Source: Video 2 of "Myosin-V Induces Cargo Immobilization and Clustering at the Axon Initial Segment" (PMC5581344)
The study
The authors use two chemically induced dimerization systems to attach different motor proteins to the same cargo at chosen times in living cells, and test how the motors together affect cargo transport.

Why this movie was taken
It applies the assay to a dissociated rat hippocampal neuron (about 12-16 days in vitro) expressing three constructs: a red-fluorescent peroxisome tag (PEX3-mRFP-FKBP-linker-GID1), the kinesin-1 motor Kif5-GFP-GAI and MyoVb-iRFP-FRB. Gibberellin couples Kif5 to peroxisomes; rapalog couples myosin-Vb to them. Only the peroxisome signal appears to be shown, in one panel with inverted contrast (dark = fluorescence). Printed labels mark which compounds have been added. Widefield, 40x objective, one frame every 30 s for 60 min; the printed clock appears to be min:s and to return to 00:00 at 60 min. No scale bar; neither the frames nor the caption mark which process is the axon.

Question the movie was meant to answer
How do the distribution and movement of peroxisomes in the cell body and processes compare before and after each compound is added?

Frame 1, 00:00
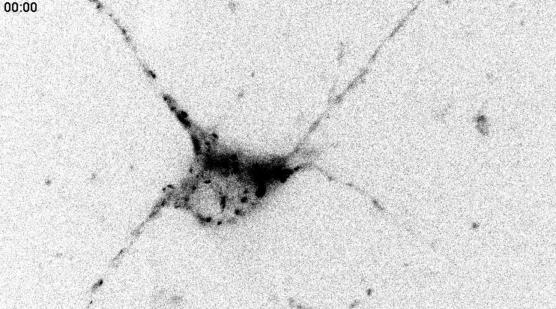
This hippocampal neuron keeps most of its peroxisomes, the organelles that oxidise fatty acids and detoxify peroxide, in the cell body. The PEX3 tag concentrates in a dense mass on one side of the soma, with separate puncta around a round, signal-poor area that is probably the nucleus. The soma extends at least four processes. Peroxisomes line the base of one thick process and are sparse farther out, while the other processes hold only scattered puncta and faint signal. Which one is the axon cannot be told here.

In other work, neuronal peroxisomes are mostly stationary, with only occasional motor-driven runs, which makes them a quiet cargo for testing added motors. Gibberellin should bind GAI to GID1 and load Kif5, which walks toward microtubule plus ends and, in other studies, favours axons. Rapalog should bridge FKBP and FRB and load myosin-Vb, which walks on actin and could anchor or oppose microtubule-driven cargo.

No compound label is printed, so this appears to be the uncoupled baseline, with both motors expressed but not deliberately attached. One frame cannot show movement, and the dense mass may be crowded peroxisomes blurred together by widefield imaging of the thick soma.

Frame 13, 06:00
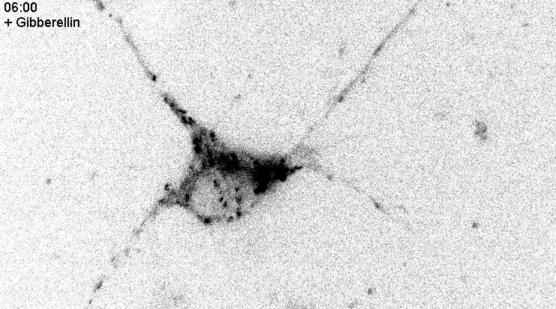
Before coupling, this neuron's peroxisomes mostly stay where they are. Through the roughly four to five minutes without compound, the dense somatic mass, the row at the base of the thick process and several puncta along the processes hold their places. Small movements do occur: in the first minute a short streak beside the nucleus resolves into a row of puncta, which then shifts only slightly. These peroxisomes probably lie above or below the nucleus, since they do not enter it. Such local shuffling fits diffusion, cytoplasmic jostling or brief endogenous motor runs, and suggests that expressing the motors uncoupled does not disperse the cargo.

Gibberellin is now present, but for only a minute or two. It should be entering the cell and starting to load Kif5, yet no clear outward movement has appeared. The crowded peroxisomes at the thick process base look more separate, perhaps early loosening, but a slight focus change could do the same.

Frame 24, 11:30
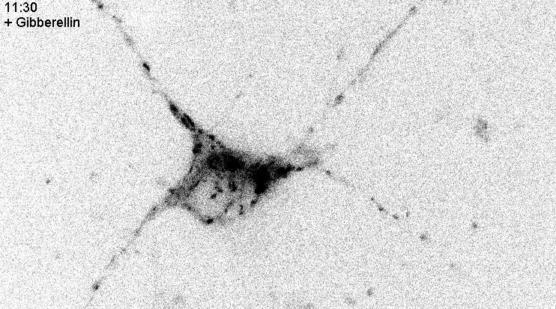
Peroxisomes are now leaving the soma for one thin process, the first clear outward traffic since gibberellin was added. This process starts beside the dense somatic mass. From about 07:00 a punctum moves along its proximal part, and by 09:30 it reaches the peroxisome that had rested there since the start. At 10:00 several are strung along the process, with a faint one well beyond that resting place; by 11:30 one also sits just beside the shaft, perhaps in a side branch. Meanwhile the tip of the mass draws out into a row of peroxisomes pointing into the process, probably its supply.

This fits Kif5, now bound through GAI–GID1, pulling peroxisomes toward microtubule plus ends. Kinesin-1's known axonal preference (PMC5746200) makes this process a candidate axon, though no marker confirms it. With frames 30 s apart most individual runs cannot be followed, so speed stays uncertain.

The response is selective and partial. In the thick process one punctum creeps outward while its base stays crowded; the other two processes gain little. Peroxisomes over the nucleus rearrange repeatedly, perhaps pulled along differently oriented microtubules, yet most of the dense mass remains, possibly because coupling is incomplete or the cargo is crowded or tethered.

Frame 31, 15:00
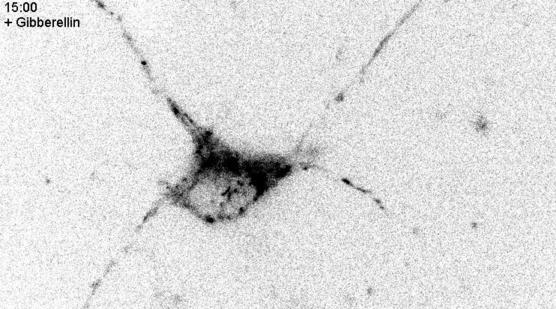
Kif5-coupled peroxisomes keep leaving the soma for the candidate axon, now as a compact group. The row at the tip of the dense mass, earlier suspected as the supply, gathers at the process entrance by 12:30 and separates by 13:00. At 14:00 a dark cluster lies well inside the process, leaving a blunter somatic edge and a straggler at the neck. It then advances only slightly, and by 15:00 peroxisomes are strung along the process ahead of it. This fits bursts of kinesin-driven movement broken by pauses, perhaps from detachment or crowding. The farthest puncta have faded; they may have moved on, turned back or left focus.

Outward movement elsewhere is weaker. In the opposite process, a punctum that appeared just outside the soma by about 12:00 starts outward between 14:00 and 15:00. In the thick process the lone punctum still creeps outward, but the base thins while the adjoining soma becomes denser. Some peroxisomes there may be moving somaward: in dendrites kinesin-1 prefers the stable, mostly minus-end-out microtubules, which lead back to the soma (PMC5746200). Focus could contribute too. The bulk of the somatic mass still remains.

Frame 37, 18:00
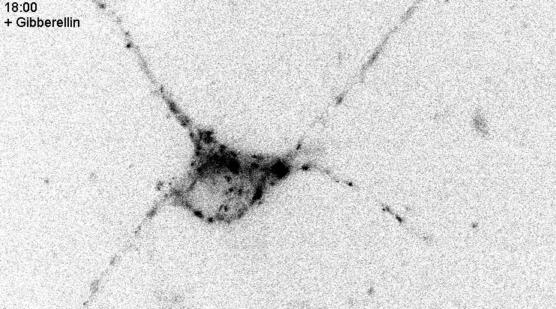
Kif5-coupled peroxisomes advance farther along the candidate axon, then stall. Between 15:00 and 16:30 the compact group spreads into separate puncta and its leaders pass the earlier resting place, while one faint punctum lies about as far out as the first arrivals had reached at 10:00–11:30; from then to 18:00 the leaders hardly move. Peroxisomes advance in other processes too. The creeping punctum in the thick process makes its longest step between 15:00 and 16:00 and then stops, and the one in the opposite process moves outward until about 17:00. This supports the run-and-pause behaviour suggested earlier, perhaps with motors detaching or cargo meeting obstacles or tethers, and shows that the candidate axon is favoured rather than exclusive.

In the soma, the dense mass begins dividing into clumps. By 17:30–18:00 a compact cluster sits at the candidate axon's entrance, with a lighter gap behind it. Kif5 may be gathering peroxisomes there faster than they can enter. Peroxisomes over the nucleus go from clumped to scattered puncta. The final frame is sharper, so focus may exaggerate the separation, and a punctum newly visible at a neighbouring process's base needs confirmation.

Peroxisomes still line the thick process base, and by 18:00 one has moved just beyond it, which weakens my earlier suggestion of net somaward movement.

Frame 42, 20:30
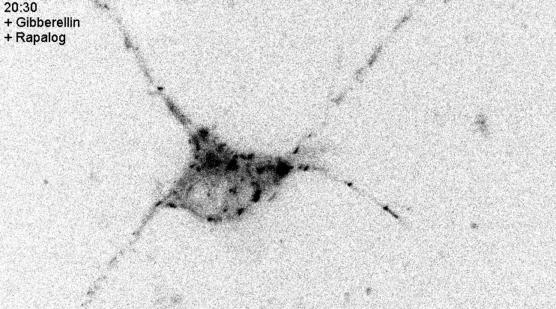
Kif5 coupling keeps redistributing peroxisomes within the soma, while the candidate axon gains little new cargo. Its leading puncta stay within a short stretch, though the outer one still shifts back and forth, and the faint farthest one is lost from view. The compact cluster still plugs the entrance; by 19:30–20:30 its edge tapers into a few puncta in the neck, so export looks like a trickle rather than another group. In the thick process, the peroxisome that had just left the crowded base settles there and brightens.

A clearer movement is along the cell edge below the nucleus. Peroxisomes there creep toward the process on the opposite side of the soma from 18:30, then reach its base between 19:30 and 20:00, so Kif5 probably finds suitable microtubules toward more than one process. The punctum questioned at the neighbouring process base is now confirmed; it does not advance, but a second, fainter one lies beyond it by 20:30. The somatic mass continues to divide into clumps.

Rapalog appears at 20:00, probably too recently for much myosin-Vb to load. The axonal stall began earlier, so it cannot be attributed to myosin-Vb tethering.

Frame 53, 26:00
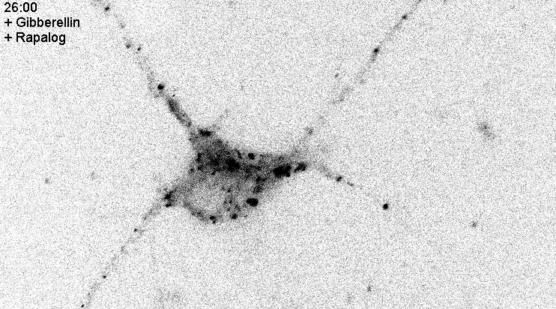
Peroxisomes gain little net distance at the front of the candidate axon during the first six minutes of rapalog, as expected if myosin-Vb is starting to hold Kif5-bound cargo on actin. The elongated leader there condenses into one round punctum between 20:30 and 21:00, ending its small local shifts, then stays put until 26:00. This is not proof of anchoring, because the axonal stall preceded rapalog.

Kif5-driven transport has probably not stopped. In the neighbouring process, small puncta form a row at the base and its leading members lie farther out by 26:00. In the candidate axon a small punctum takes up a place beyond the neck by 24:00, and from 24:00 to 26:00 part of the cluster plugging the entrance shifts a short way into the neck and forms a second clump. Near the opposite process, peroxisomes gather at the base by 24:00–26:00 rather than clearly streaming outward.

In the soma, peroxisomes beside the nucleus coalesce from an elongated group into a compact, rounded clump by 25:00–26:00. Motors may be pulling peroxisomes onto shared tracks, or two-headed motors with two cargo-binding sites may be linking them. The distal puncta sharpen in several processes together, so a focus shift could explain much of their apparent gain.

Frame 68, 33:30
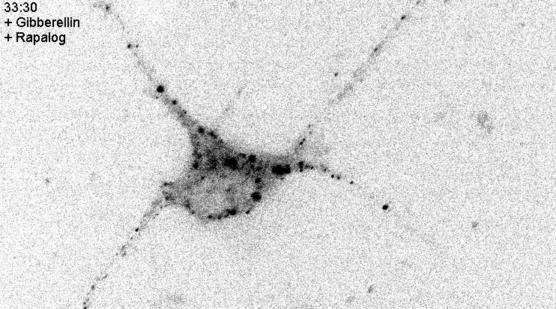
Peroxisomes carrying both motors now divide into stationary clumps and a smaller set that still shifts locally, which fits myosin-Vb anchoring that outweighs but does not abolish Kif5 pulling. The leading punctum in the candidate axon and the largest one in the thick process barely move throughout, and the cluster plugging the axon entrance also stays. Its second clump, however, loosens from about 30:00 and leaves a string of small puncta through the neck by 33:30, so a trickle continues.

Peroxisomes at the thick process base resolve from an elongated mass into separate puncta, and a short row persists at the neighbouring process base. The opposite process's basal cluster also loosens, but the puncta farther along that process mostly become clearer where they already lie, so they need not be escapees from it.

In the soma, the dense mass thins into discrete clumps while peroxisomes line the cell edge below the nucleus. Myosin-Vb may be holding them on cortical actin, but Kif5 began gathering them there before rapalog. Puncta over the nucleus come and go, so focus may contribute.

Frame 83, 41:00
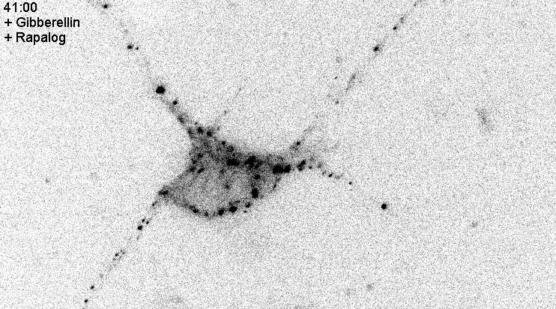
Peroxisomes carrying both motors now mostly hold position, which strengthens the reading that myosin-Vb anchoring outweighs Kif5 pulling, although myosin-Vb itself is not seen. The leaders in the candidate axon and thick process stay put, as does the cluster plugging the axon entrance. The neck beyond it keeps a few puncta that rearrange without gaining ground, so the suspected trickle has nearly stopped.

The remaining movement is local. In the opposite process, one proximal punctum strengthens by 35:00–36:00 and then stays there with small companions. Peroxisomes scattered at its base until 38:30 draw into a narrow tip by 40:00 as the adjoining soma edge straightens; cell-edge retraction could explain this as well as motor transport. The neighbouring process's basal row dwindles to mainly one punctum.

Along the cell edge below the nucleus, peroxisomes spread into a more even row that persists, consistent with capture on cortical actin. The clump beside the nucleus elongates and rounds without leaving, perhaps tugged between motors.

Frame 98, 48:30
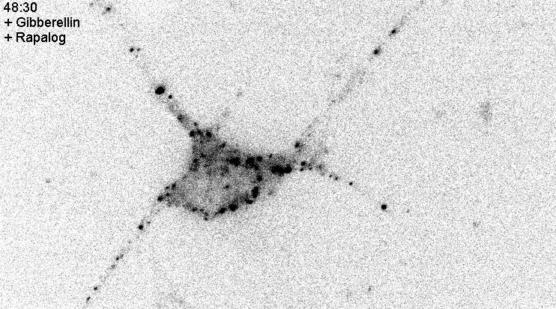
Peroxisomes carrying both motors remain largely anchored, and their remaining movement is short-range. The leaders in the candidate axon and thick process, and the cluster plugging the axon entrance, hold their places, so no outward stream has resumed. Kif5 may still be pulling weakly: a small punctum in the thick process creeps outward over several minutes until it nearly reaches the stalled leader. Dynein walking on minus-end-out microtubules, or passive drift, could also do this.

In the soma, the clump beside the nucleus elongates from about 43:30 and by 45:00 joins the peroxisomes along the lower edge, making a nearly continuous curved row. That is consistent with myosin-Vb capture on cortical actin, although the row also follows the nuclear border. The lower cell edge becomes more angular, so a change in cell shape probably helps arrange it.

At the base of the opposite process, the narrow tip opens into several separate puncta by 45:00, with no clear advance farther out. The neighbouring process's basal punctum strengthens but stays there.

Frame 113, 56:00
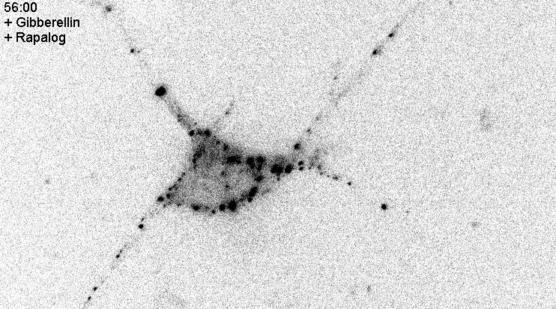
Peroxisomes carrying both motors stay largely anchored more than half an hour after rapalog, even while the cell changes shape around them. Between 52:00 and 56:00 the soma's angular lower border flattens and pulls inward. One peroxisome at its tip moves in with it, as expected if it is attached to the cortex, though confinement between membrane and nucleus could do the same. The rest of the lower row shifts much less, so most of it need not be tied to that border. Small peroxisomes also line the soma edge between the opposite and thick processes by 55:00–56:00.

The leader in the candidate axon does not move, and the clumps at its entrance only separate slightly. In the thick process, the creeping small punctum touches the stalled leader by 50:30–51:00 and is then no longer separate. The leader stays larger afterwards, so the two have probably joined, which shows one way such clumps can grow.

Anchoring is still incomplete, but outward escape is not evident. Small puncta become visible beyond the neighbouring process's stationary basal punctum from about 51:30 and hold or edge slightly back, and its farthest clear punctum continues to shift slowly somaward.

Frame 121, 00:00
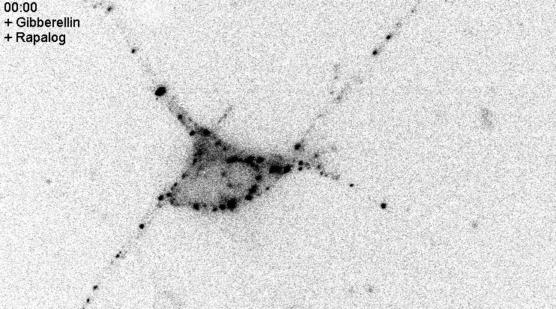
Peroxisomes carrying both motors stay anchored to the end of the hour (the clock has returned to 00:00, so this is 60 min). The leaders in the candidate axon and thick process, the clumps at the axon entrance and the row along the lower soma edge all hold their places. One small punctum in the axon neck creeps outward, barely beyond frame-to-frame jitter.

In the soma, separate clumps above the nucleus draw into a nearly continuous row by 58:00, which with the side row outlines much of the nuclear border. Not all of the somatic arrangement therefore need reflect cortical actin; perinuclear confinement or clustering probably contributes. In the neighbouring process, the small puncta beyond the base fade without a clear advance, so no new export shows there either.

Overall, gibberellin was followed by outward traffic, and rapalog by increasingly local movement, consistent with myosin-Vb opposing Kif5. But the axonal stall, and the halting of puncta in the thick process, began before rapalog, so this cell alone cannot prove it.

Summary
This hippocampal neuron keeps most of its peroxisomes in the soma, and the two compounds load motors onto them in turn. During the uncoupled baseline (about the first five minutes), peroxisomes only shuffle locally. Gibberellin, present from 05:00, should then attach Kif5. From about 07:00 peroxisomes move along one thin process, a candidate axon; by 10:00 some lie well beyond the baseline ones, and at 13:00–16:30 a compact group enters and spreads out. Single peroxisomes also advance in the thick process (to 16:00) and the opposite process (to about 17:00). The axonal advance stalls by 16:30–18:00, while the dense somatic mass begins dividing into clumps. Rapalog appears at 20:00 and should add myosin-Vb, which can hold or oppose cargo on actin. The outer axon is already quiet, but the soma and other processes calm only gradually: a few puncta still extend into the neighbouring process at 20:30–26:00, local shifts continue to about 33:30, and movement is then mostly short-range. From 26:00 to 60:00 the leading puncta in the candidate axon and thick process stay nearly fixed. The somatic mass resolves into clumps along the lower cell edge and nuclear border. Neither motor is visible, so their actions are inferred.

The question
The movie answers partly. Before compound, peroxisomes are concentrated in the soma and show little net movement. After gibberellin, they enter the candidate axon, most clearly at 07:00–16:30; its peroxisome signal roughly doubles and stays raised to 60:00, although most remain in the soma and other processes gain little. After rapalog, no comparable outward group appears; the same leaders persist at 26:00, 41:00 and 60:00, while the soma becomes more clumped. This fits myosin-Vb anchoring Kif5-driven cargo; in fly oocytes myosin-V likewise anchors cargo against kinesin-1 (PMC7112953). However, the axonal stall and the halting of thick-process puncta preceded rapalog, focus varied, 30 s sampling misses fast runs, and one cell without a gibberellin-only or rapalog-only control cannot separate myosin-Vb from time.

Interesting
1. Peroxisomes form rounder, more distinct clumps in the soma and processes. In the thick process a small punctum creeps up to the stalled leader and apparently joins it at about 51:00, so clumps can grow by arrival. Confidence is moderate for clumping, low for cause, because focus sharpened and blur hides single organelles. Confocal stacks with a rapalog-only control, plus FRB without a motor, would test whether motors cross-link them.

2. Several peroxisomes stop before rapalog and never move again: the thick process's two main puncta by 16:00–18:30, and the axonal leader, which settles slightly beyond the baseline punctum's site, where peroxisomes had already paused from about 11:00. One punctum lies just beside the shaft nearby, so the axonal site could be a branch, or a bouton or microtubule end that stops Kif5 cargo. The stalls are fairly certain, the cause is not. Imaging microtubule, actin and synaptic markers, with gibberellin alone, would test it.

3. Peroxisomes line the lower soma edge, and when that edge pulls inward at 52:00–56:00 the one at its tip follows clearly while the rest shift much less; others outline the nuclear border. Cortical capture could explain the first; perinuclear confinement could explain most of the row. Confidence in cortical attachment is low. Actin and nuclear labels, with latrunculin after rapalog, should show which peroxisomes are released.

